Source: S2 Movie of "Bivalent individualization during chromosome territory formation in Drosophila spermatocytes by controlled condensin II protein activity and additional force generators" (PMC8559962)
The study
The authors use time-lapse imaging of fluorescently marked centromeres, telomeres, satellite DNA and chromatin in spermatocytes of Drosophila melanogaster males, to study how chromosomes are arranged in the nucleus before and during the first meiotic division (M I).

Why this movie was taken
To characterize a telomere marker in spermatocytes going through M I. No mutation under test or drug treatment is stated. Green is EGFP-HOAP, a telomere protein tagged at its own gene (caravaggio); magenta is the histone His2Av-mRFP, strong on chromatin and weak and diffuse in the rest of the nucleus. Each frame is a maximum intensity projection of a spinning disc confocal stack (46 planes, 0.5 µm apart), stated interval 45 s. One sequence is played three times: both colours; both colours with added dots marking telomeric signals; then EGFP-HOAP alone in grey. The printed clock (h:min:sec) starts at 0:00:00; the last frame reads 0:50:17. Its zero is the movie start, not a cell event. Magenta display was adjusted over time. Scale bar 3 µm.

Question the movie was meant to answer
How many EGFP-HOAP spots can be told apart in a spermatocyte, and where are they relative to the chromatin as the cell goes through M I?

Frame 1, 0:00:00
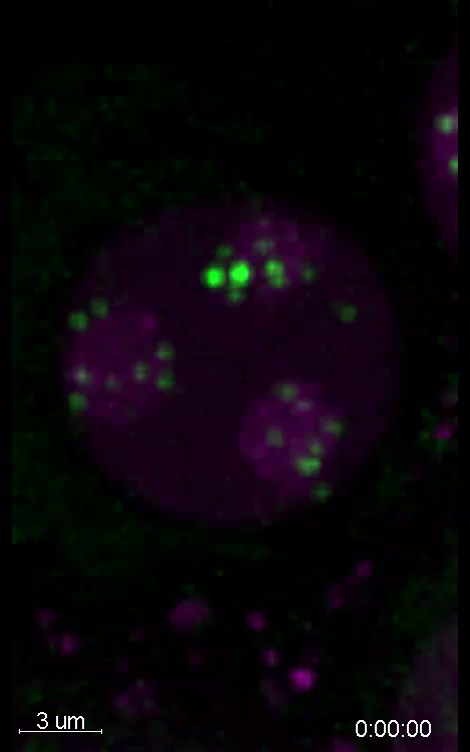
The system is a primary spermatocyte, in which homologous chromosomes must stay paired until they separate in M I. Male Drosophila do this without crossovers or a synaptonemal complex. From other work, conjunction proteins hold the homologs together, and during prophase the bivalents move apart into territories at the nuclear envelope: one each for chromosomes 2 and 3, one for X-Y, with the small fourth often near X-Y. HOAP belongs to the cap that stops chromosome ends fusing. Eight replicated chromosomes have 32 chromatid ends, so 32 spots are expected if all are separate, 16 if sister ends stay together.

This cell is still in prophase I. Diffuse His2Av fills a round nucleus about 12 µm across with a distinct edge, suggesting an intact envelope, and the chromatin forms three loose, weakly labelled territories near the periphery. I count roughly 24 HOAP spots, mostly in or beside territories. About eight belong to one territory and seven or eight to another, close to the eight ends of a major autosomal bivalent, so many sister ends are probably already apart. The third has two far brighter spots, perhaps clustered telomeres or ends carrying more HOAP, possibly sex-chromosomal. One spot lies apart from obvious chromatin. Overlap in projection makes the count a minimum.

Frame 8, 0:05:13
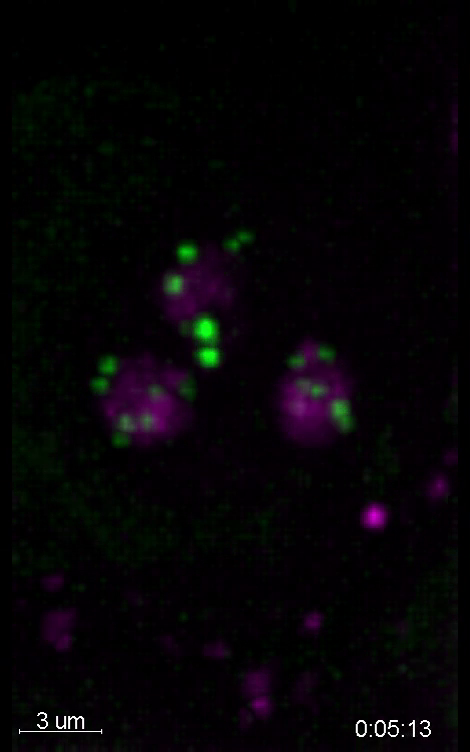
The spermatocyte leaves prophase and enters M I. Between about 1:29 and 3:43, the diffuse nuclear His2Av and its sharp edge fade almost completely while chromosomal His2Av persists, so display adjustment alone is unlikely to explain the loss. Most likely the nuclear envelope became permeable and unbound histone leaked out. In other work the lateral envelope persists through M I in fly spermatocytes (PMC5957430), so this need not mean full disassembly.

The three chromatin masses then become more compact and move inward, the third most clearly, probably through condensation and release from the envelope. Microtubule pulling is less likely this soon, because in other work microtubules stay out of the nuclear interior for 3–5 min after this leak and rapid kinetochore jumps begin at about 5 min (PMC5957430). The masses stay separate, as expected for distinct bivalents. Many HOAP spots now sit at chromatin margins, as if condensation leaves chromosome ends projecting.

The two brightest spots stay together but now lie largely outside the third mass, and the formerly isolated spot has apparently joined faint ones on its other side. In other work condensation at this stage separates the fourth-chromosome bivalent from the X-Y territory (PMC9359577), and the Y carries very little His2Av (PMC5957430). These ends may therefore belong to the fourth chromosomes or to weakly labelled sex chromatin. About 20 spots are distinguishable; the lower count probably reflects overlap, not telomere loss.

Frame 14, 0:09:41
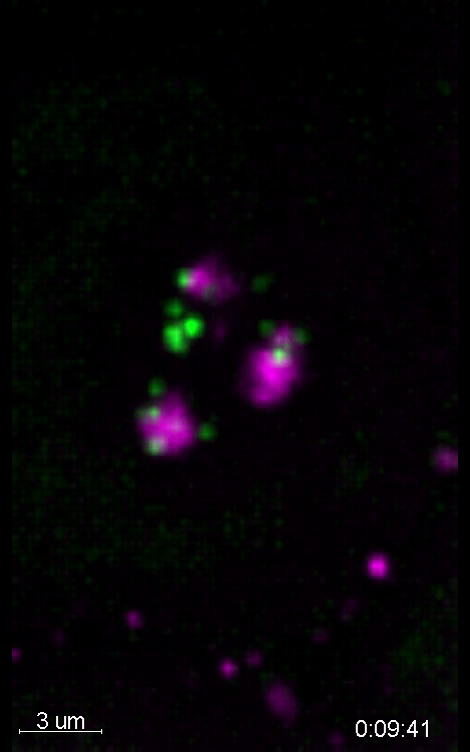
The bivalents are condensing rapidly and being repositioned, as expected in prometaphase I. The two major His2Av masses lose about a third or more of their area by 0:07:27 and then change little, while the third keeps shrinking to 0:08:56; all three brighten, which display adjustment may partly explain, but not the smaller outlines. One major bivalent shifts nearly 2 µm inward and becomes elongated, while the third mass and the other major bivalent end slightly farther apart. The bivalents are therefore not yet converging on a common plate, and kinetochore microtubules are probably pulling them individually.

The two brightest HOAP spots merge at 0:07:27, then resolve by 0:08:11 into a tight group of about four that leaves the third mass with almost no visible His2Av. This supports clustered telomeres, and favours the tiny fourth-chromosome bivalent over the sex chromosomes.

HOAP spots still fringe the other masses, but only about 17 are now distinguishable, against about 23 at 0:08:11. Tighter packing and overlap probably explain the drop.

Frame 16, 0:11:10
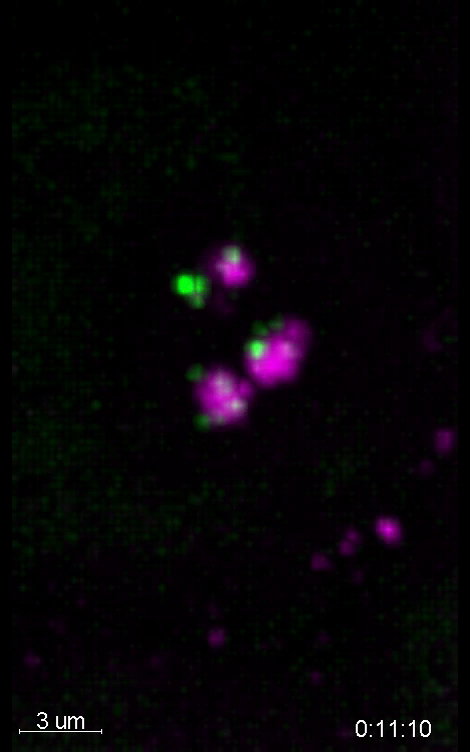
The bivalents now begin to converge, as expected when prometaphase spindle forces start gathering them toward a plate. The two major bivalents close from about 4.3 to 2.5 µm, mostly after 0:10:26, and the third mass also draws somewhat nearer to them. Shared drift cannot explain shrinking distances. By 0:10:26 one major bivalent has extended a small His2Av knob toward the other, then moves that way with two HOAP spots on its trailing side. This suggests kinetochore microtubules pulling centromeric chromatin ahead of some chromosome ends, though neither centromeres nor spindle are labelled. In other work the third chromosomes carry prominent His2Av blobs beside their kinetochores (PMC5957430), so the knob could be one of these.

The brightest HOAP group tightens to about three resolvable spots and stays near the third mass. It still lacks matching His2Av, with only a faint patch beside it. That does not argue against the fourth chromosomes: in other work His2Av-mRFP does not readily show their bivalent (PMC6538143). Ends of the weakly labelled Y or X heterochromatin remain an alternative, and the faint patch may be such chromatin. About 15 spots are distinguishable, slightly fewer than before.

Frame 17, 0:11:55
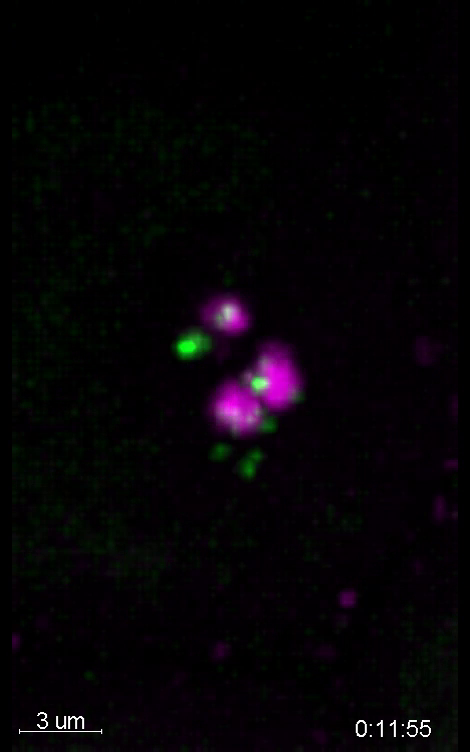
The three chromatin masses converge faster, as expected when prometaphase spindle forces gather bivalents toward a plate. The third mass moves about 1.7 µm in 45 s and ends roughly 1.3 µm nearer the farther major bivalent, while the two major bivalents close from about 2.5 to 1.8 µm and almost touch. The major bivalents also change outline and rearrange their HOAP spots, probably reorienting as microtubule attachments change.

The brightest HOAP group keeps pace with the third mass, staying 1.7–1.9 µm away, and the faint His2Av patch beside it comes along. Shared movement suggests that all three are linked, or carried by common forces. It fits a fourth-chromosome bivalent keeping company with X-Y, but does not prove it.

Three faint HOAP spots now lie 1.5–2 µm from the centre of the farther major bivalent, without visible His2Av. They are not left behind by its movement, which is only about 0.6 µm and partly toward them. They may cap thin, weakly labelled arms swung or pushed outward, although detached HOAP cannot be excluded. About 16 spots are distinguishable, essentially unchanged.

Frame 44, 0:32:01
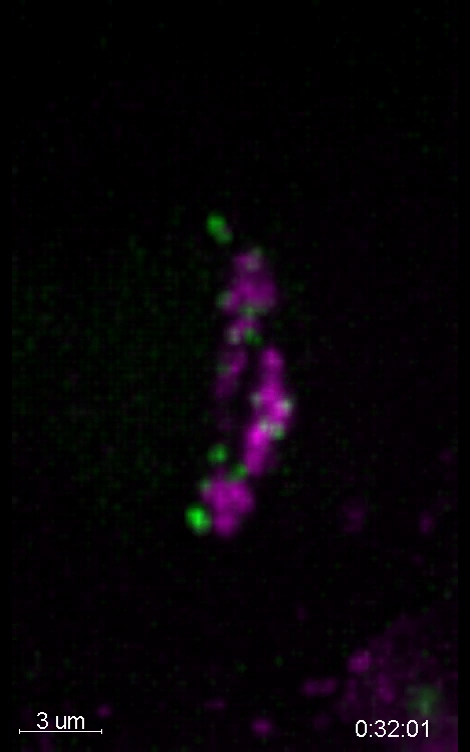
The spermatocyte completes congression, holds its bivalents together, then enters anaphase I. By 0:14:54 the three masses form a cluster about 4 µm across and stay close through 0:29:47, a metaphase-like wait of about 15 min, close to the 15–20 min stable plate reported in other work (PMC6538143). Between 0:29:47 and 0:30:32 part of the cluster starts to split, and by 0:32:01 the chromatin stretches to about 10 µm, so homolog conjunction has probably been released.

Two masses lie near opposite ends, but a third, 4–5 µm long, still spans the middle with several HOAP spots at mid-length. Its centromeres are probably pulled apart while chromosome ends trail; a faint strand running between the two separated masses may also be a stretched, trailing arm.

The brightest HOAP group resolves into several spots, lines up along the future separation axis, and is then replaced by strong spots at both ends. Division between both poles is what fourth chromosomes should do, though their His2Av remains unseen. About 16–18 spots are distinguishable.

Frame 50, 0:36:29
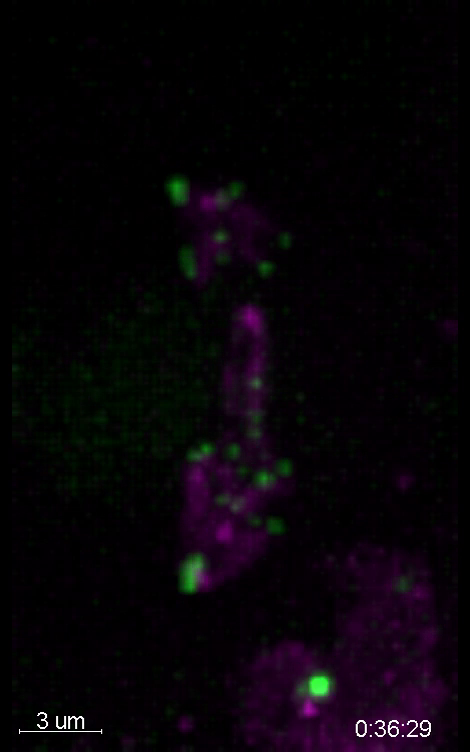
The spermatocyte finishes the main anaphase movement and its chromatin begins to loosen, as in telophase I. The outermost HOAP spots separate from about 10.5 to 13.5 µm by 0:33:31, then by only about another 1 µm. From 0:34:15, His2Av masses near both poles become broader and dimmer, with their HOAP spots spread apart. Dimming could partly be bleaching or display adjustment, but the broadening suggests decondensation.

The middle bivalent stretches to about 8 µm. Its lower part joins the lower group, but its upper part stalls short of the upper group. This part ends as a hairpin, with its bend leading and HOAP spots trailing, so it is probably a lagging homolog pulled by its centromere and perhaps still tethered below. The faint strand between the separated masses mostly withdraws downward, HOAP-tipped, so it probably belongs to the lower group.

The brightest HOAP signals lead at both poles, fitting early-arriving fourth chromosomes. I count about 22 spots, eight above, three on the laggard and 11 below, excluding the neighbouring nucleus. Decondensation probably eases overlap.

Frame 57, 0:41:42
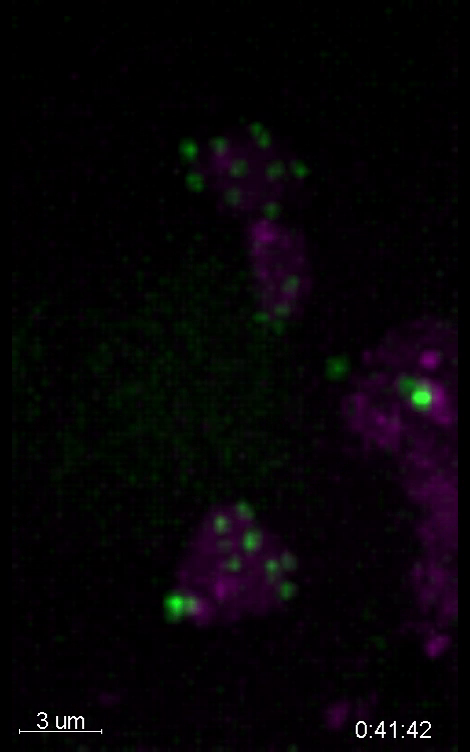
The lagging homolog frees itself and segregates correctly, joining the upper chromosomes late in M I. By 0:37:59 it has pulled clear of the lower group. Over the interval it becomes shorter and wider than the thin hairpin, as expected if stretched arms relax. A faint His2Av thread still trails toward the lower group at 0:38:43, supporting the tether I suggested. It nears the upper group mainly after 0:40:13, and by 0:41:42 the two touch.

Its four visible HOAP spots all trail, with none at the leading tip. This fits a chromosome 2 or 3 with a central centromere and four resolved chromatid ends.

The outermost HOAP spots move from about 14 to 17 µm apart, probably through continued spindle and cell elongation. His2Av becomes more even within rounder masses, consistent with decondensation and nuclear reassembly. In the lower group most HOAP spots face the former equator, while the bright ones stay poleward. I count about 24: ten upper, four on the latecomer, ten lower. With 16 ends expected per pole, some still overlap.

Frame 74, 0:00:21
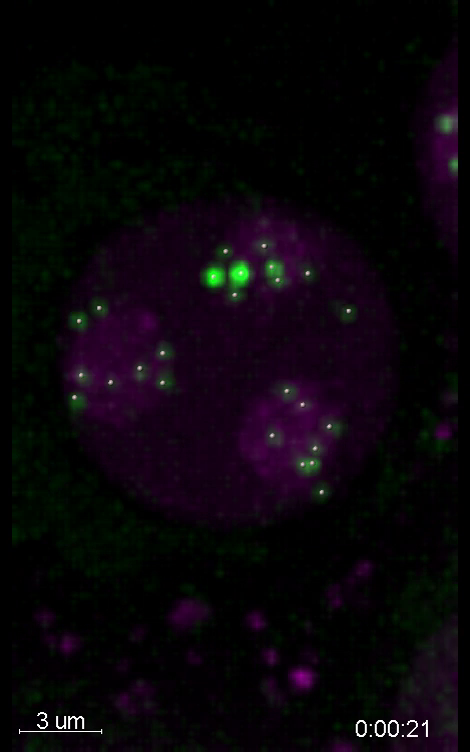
The two daughter chromosome sets finish separating and settle into telophase nuclei. The outermost HOAP spots move from about 17 to 22 µm apart, slowing by 0:49:54, presumably as the spindle and cell elongate. The upper set incorporates the late homolog: the joined mass shortens from about 7 to 5 µm, its HOAP spots mostly along the margin. The lower set rounds up, its brightest HOAP still poleward. Marginal telomeres could reflect attachment to a reforming envelope, which is unmarked.

The sequence then restarts in prophase with dots on the HOAP spots; its clock reads roughly 25 s earlier for the same images. I count 25: eight in each of two territories, nine in and around the third, including the isolated one. Eight matches a major autosomal bivalent with every chromatid end resolved, as expected if, as in other work, sister cohesion is almost lost in growing spermatocytes (PMC9359577). X-Y plus the fourths should give 16, so some ends must cluster or overlap. If the two bright spots, which later resolve into several, hold the fourths' eight ends, the remaining seven would nearly account for X-Y.

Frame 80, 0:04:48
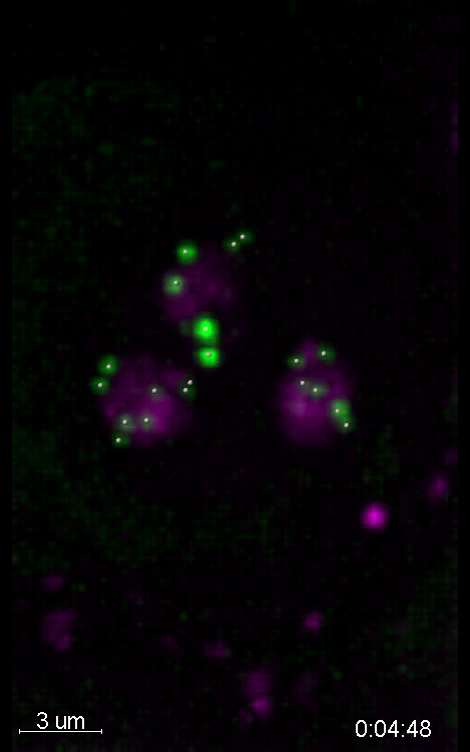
In the marked replay, the spermatocyte again releases its diffuse nuclear His2Av and compacts its bivalents. The HOAP count now fits chromosome arithmetic better. At 0:01:05 I count about 26 marked spots: eight in each major territory and ten with the third. That third group comprises the two brightest spots plus eight others. The eight would match the chromatid ends of X-Y, leaving the bright pair as plausible clustered fourth-chromosome ends. Ten reappear there at 0:04:03, including the formerly isolated spot, now drawn closer.

At 0:04:03 one major bivalent shows four close pairs of spots. These could be sister ends, barely resolved, at its four chromosome ends, although proximity alone does not identify sisters.

By 0:04:48 only about 20 spots remain marked: eight and six on the major bivalents, and six around the third. Fewer, brighter spots border the third mass, so overlap or clustering is likelier than telomere loss. The marks are not exact: a faint spot beside the bright pair goes unmarked, and one autosomal territory briefly carries nine.

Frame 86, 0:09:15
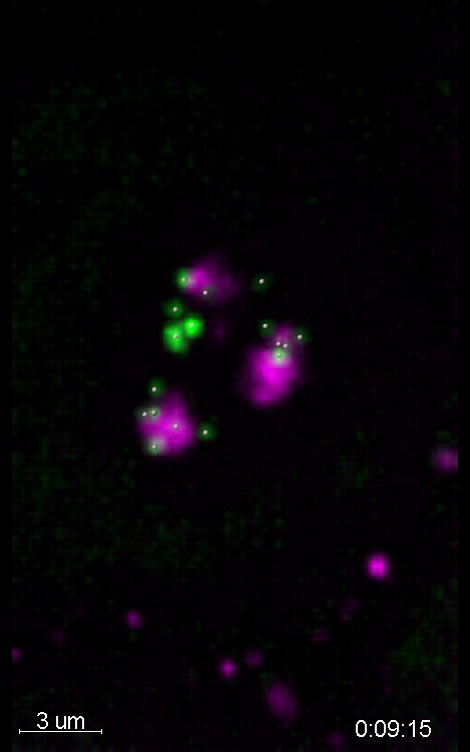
In the marked replay, the bivalents again condense and are moved individually. The major bivalent on its own side closes from about 6 to 4 µm from each of the others, while those two move about 1 µm farther apart.

Marked HOAP spots fall from about 20 to 17 after briefly reaching 23: six and five on the major bivalents, three with the third mass and three in the brightest group. The marks are minima, since an elongated bright signal carries only one.

The brightest pair fuses at 0:07:02, then opens into four marked spots at 0:07:46. Such quick merging and splitting supports overlap or clustering rather than telomere loss. Four would fit eight fourth-chromosome ends sitting in twos, but this remains a guess.

By 0:09:15 the isolated major bivalent has all its marked ends around one narrowed end, leaving its bulk HOAP-free. Either centromeres are pulling that bulk away with the arms trailing, or the whole bivalent has turned; without centromere or spindle labels these cannot be told apart.

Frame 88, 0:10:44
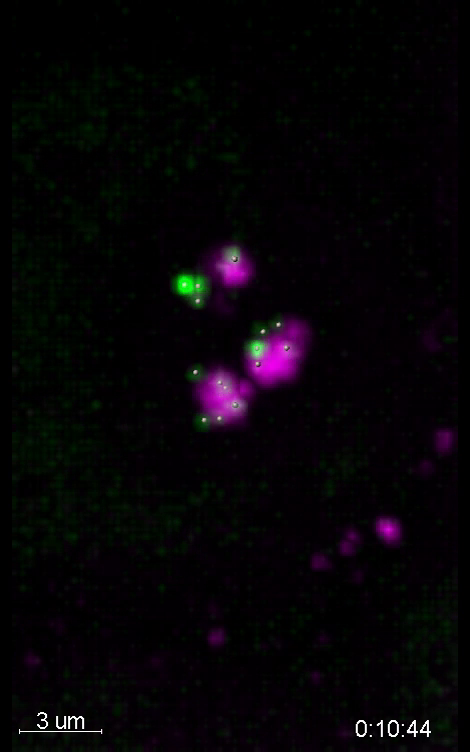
The bivalents again begin gathering, and the marked ends show how unevenly HOAP is placed on a moving bivalent. The two major bivalents close from about 4.3 to 2.6 µm, mostly after 0:10:00. One moves most, led by its small His2Av knob, and by 0:10:44 the knob lies against the other. No marked HOAP sits on the knob, which fits centromeric chromatin being pulled ahead of the telomeres, probably by kinetochore microtubules.

The partner's marked ends no longer collect at its narrowed end: by 0:10:44 several, including the strongest, lie on its inner side. That favours turning over trailing arms, and turning fits unstable early attachments.

Marks settle at 15: six and five on the major bivalents, one on the third mass and three in the brightest group. The third mass drops from three marks to one as it compacts, so overlap is likely, though its outlying spots cannot be traced. The brightest group goes from three to two and back, still about 1.2 µm from the faint His2Av patch, supporting clustering and a lasting association.

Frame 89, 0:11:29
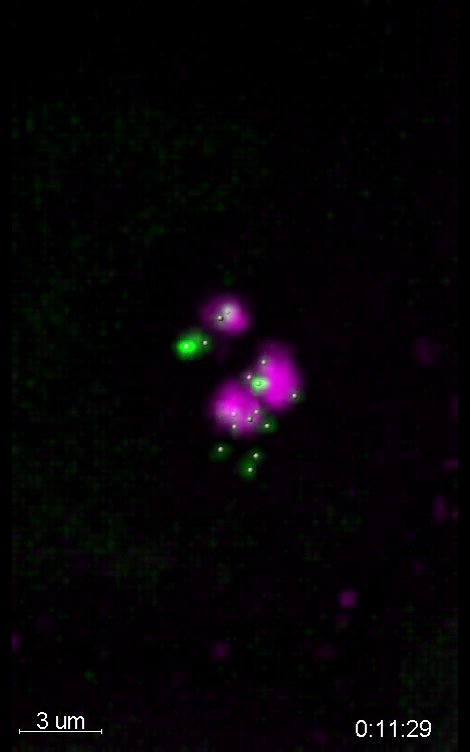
The bivalents converge quickly, and one probably turns so that some of its telomeres swing outward. The major bivalents close from about 2.6 to 1.9 µm, while the third mass moves about 1.8 µm and ends some 1.4 µm nearer the farther one, fitting spindle-driven congression.

That farther bivalent now has five marked HOAP spots on it and three beyond it. Together they make eight, matching one autosomal bivalent's chromatid ends, so these are probably telomeres on thin, weakly labelled arms rather than detached HOAP. They do not lag: the bivalent shifts about 0.6 µm, but the spots lie over 1 µm farther along roughly the same side than any end marked just before. Rotation, or microtubule forces pushing on the arms, could extend them, though individual ends cannot be followed.

Marks total 16: eight here, four on its partner, two on the third mass and two in the brightest group. That group again keeps pace with the third mass, 1.7–1.9 µm away.

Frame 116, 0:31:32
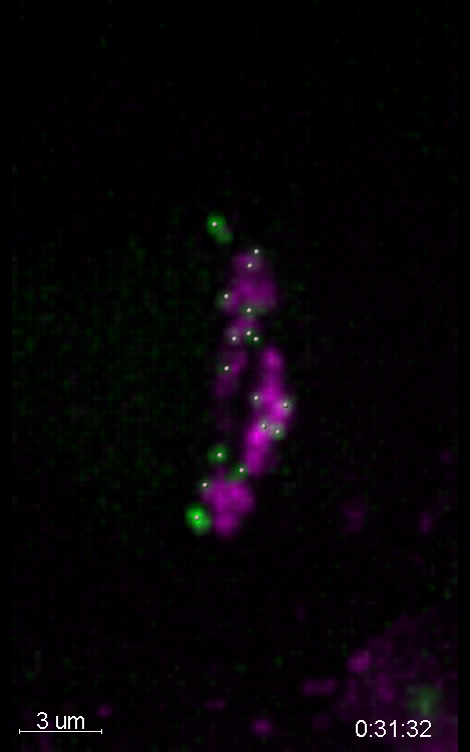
The spermatocyte gathers its bivalents, holds them under probable bipolar tension, then enters anaphase I, its first masses splitting between 0:29:18 and 0:30:03. The HOAP spots beyond the farther major bivalent are gone by the next time point, 45 s later, when all its marks lie on or beside chromatin; its arms have probably retracted or rotated back.

Marked spots rise from about 16 at 0:14:27 to 21 or 22 at 0:27:49, as ends spread within the cluster. The brightest group, now four or more marks, lines up along the future division axis. One major bivalent already lies lengthwise beside the others, HOAP near its middle. In anaphase it becomes the stretched middle bivalent, about 4.5 µm long, with four central marks and HOAP-free tips. This supports centromeres leading while chromosome ends trail; four marks for eight expected ends implies overlap.

Seventeen spots are marked. Besides bright spots at both poles, eight lie above and three below, but this needn't mean missegregation: the HOAP-marked strand counted above later withdraws downward.

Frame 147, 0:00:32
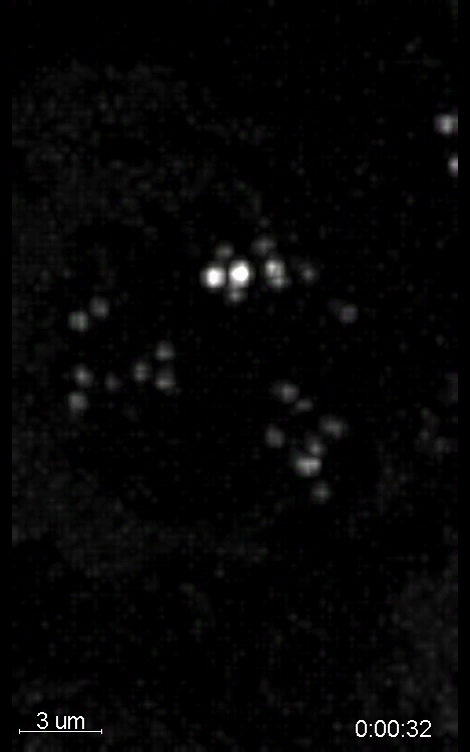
The spermatocyte is back at the start, in prophase I, now seen through EGFP-HOAP alone, so this is a replay and not a new event after anaphase. Nearly all HOAP inside the nucleus is concentrated in discrete spots, with almost no free pool. A faint haze surrounds a dark area about the size of the His2Av-filled nucleus, perhaps cytoplasmic HOAP or autofluorescence. The haze shows where cytoplasm is kept out, but does not by itself report whether the envelope is intact.

Without chromatin or dots over them, I count 24 spots: eight in one major territory, seven in the other, and nine in and around the third, including the isolated spot. In the seven-spot territory, one spot is wide and brighter, probably two overlapping ends, which would restore the expected eight. Most other spots are similarly faint, as expected if each is one chromatid end. The two brightest stand well above them, supporting several clustered ends, possibly the fourths'. They look saturated, however, so brightness cannot give the number, and extra HOAP per end remains possible.

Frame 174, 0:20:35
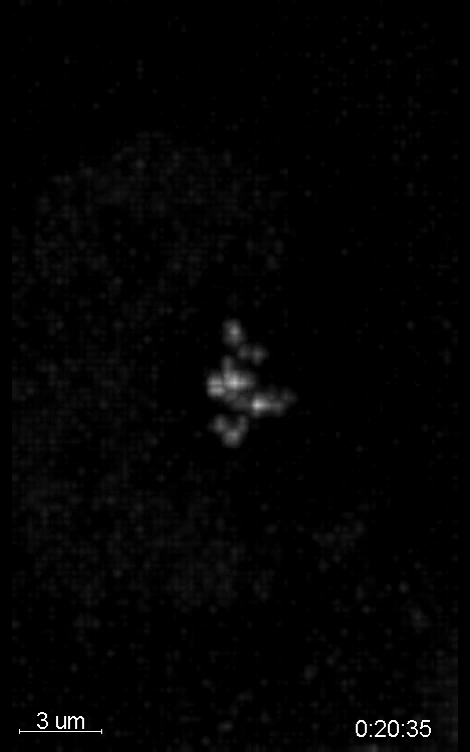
With the bivalents gathered into one metaphase-like cluster, their telomeres spend the rest of this interval being rearranged within it. The field of HOAP spots shrinks from about 10 µm across to under 5 µm, mostly by 0:13:54, as expected from spindle-driven congression, then changes little in length.

The brightest group is saturated through 0:10:56, only modestly brighter at 0:13:54, and no longer stands out by 0:16:52. Bleaching should dim every spot, so this selective loss, alongside the splitting seen earlier, favours tightly clustered ends pulled apart over unusually HOAP-rich ends.

Distinguishable spots go from about 24 at 0:03:30 to 14 or 15 at 0:10:56, 20–22 at 0:16:52, and about 16 now. That recovery argues against progressive telomere loss; overlap explains it better.

The dark zone within the haze persists after diffuse His2Av disappeared, so cytoplasm stays out of the spindle region even once histone can leak. In other work the lateral nuclear envelope persists through M I (PMC5957430), which may help keep it out.

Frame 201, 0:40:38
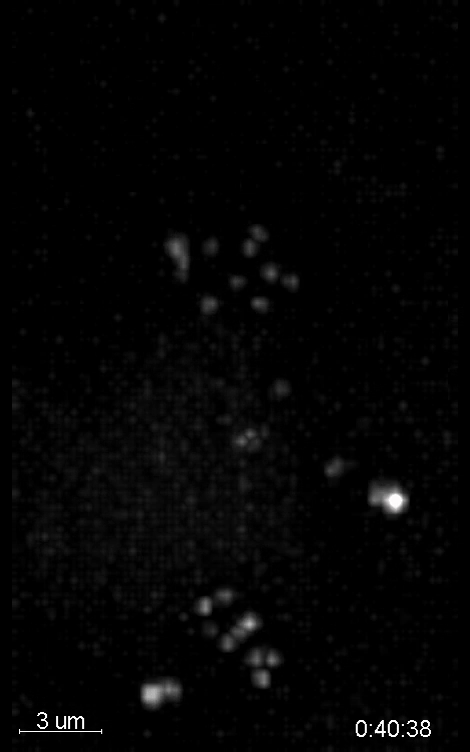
The spermatocyte separates its homologs, and HOAP shows the brightest telomere cluster being divided between the two poles. Through 0:27:16 that cluster stays on one flank of the gathered telomeres. By 0:30:14 two bright groups lie about 3 µm apart there along the division axis, and by 0:33:57 a bright, elongated signal leads at each end, some 13 µm apart. This split supports clustered fourth-chromosome ends segregating evenly.

Separation then slows, reaching about 16 µm by 0:40:38. The lagging homolog's spots draw away from the lower group, from about 2 to nearly 6 µm, but gain only about 1 µm on the upper set, so separation so far owes much to the lower set's retreat.

I count about 25 spots, excluding the neighbouring nucleus: ten upper, four on the laggard, eleven lower. Setting aside the bright pairs, the upper side has twelve, exactly the ends of three large chromosomes with sister ends apart. The lower nine suggests overlap.

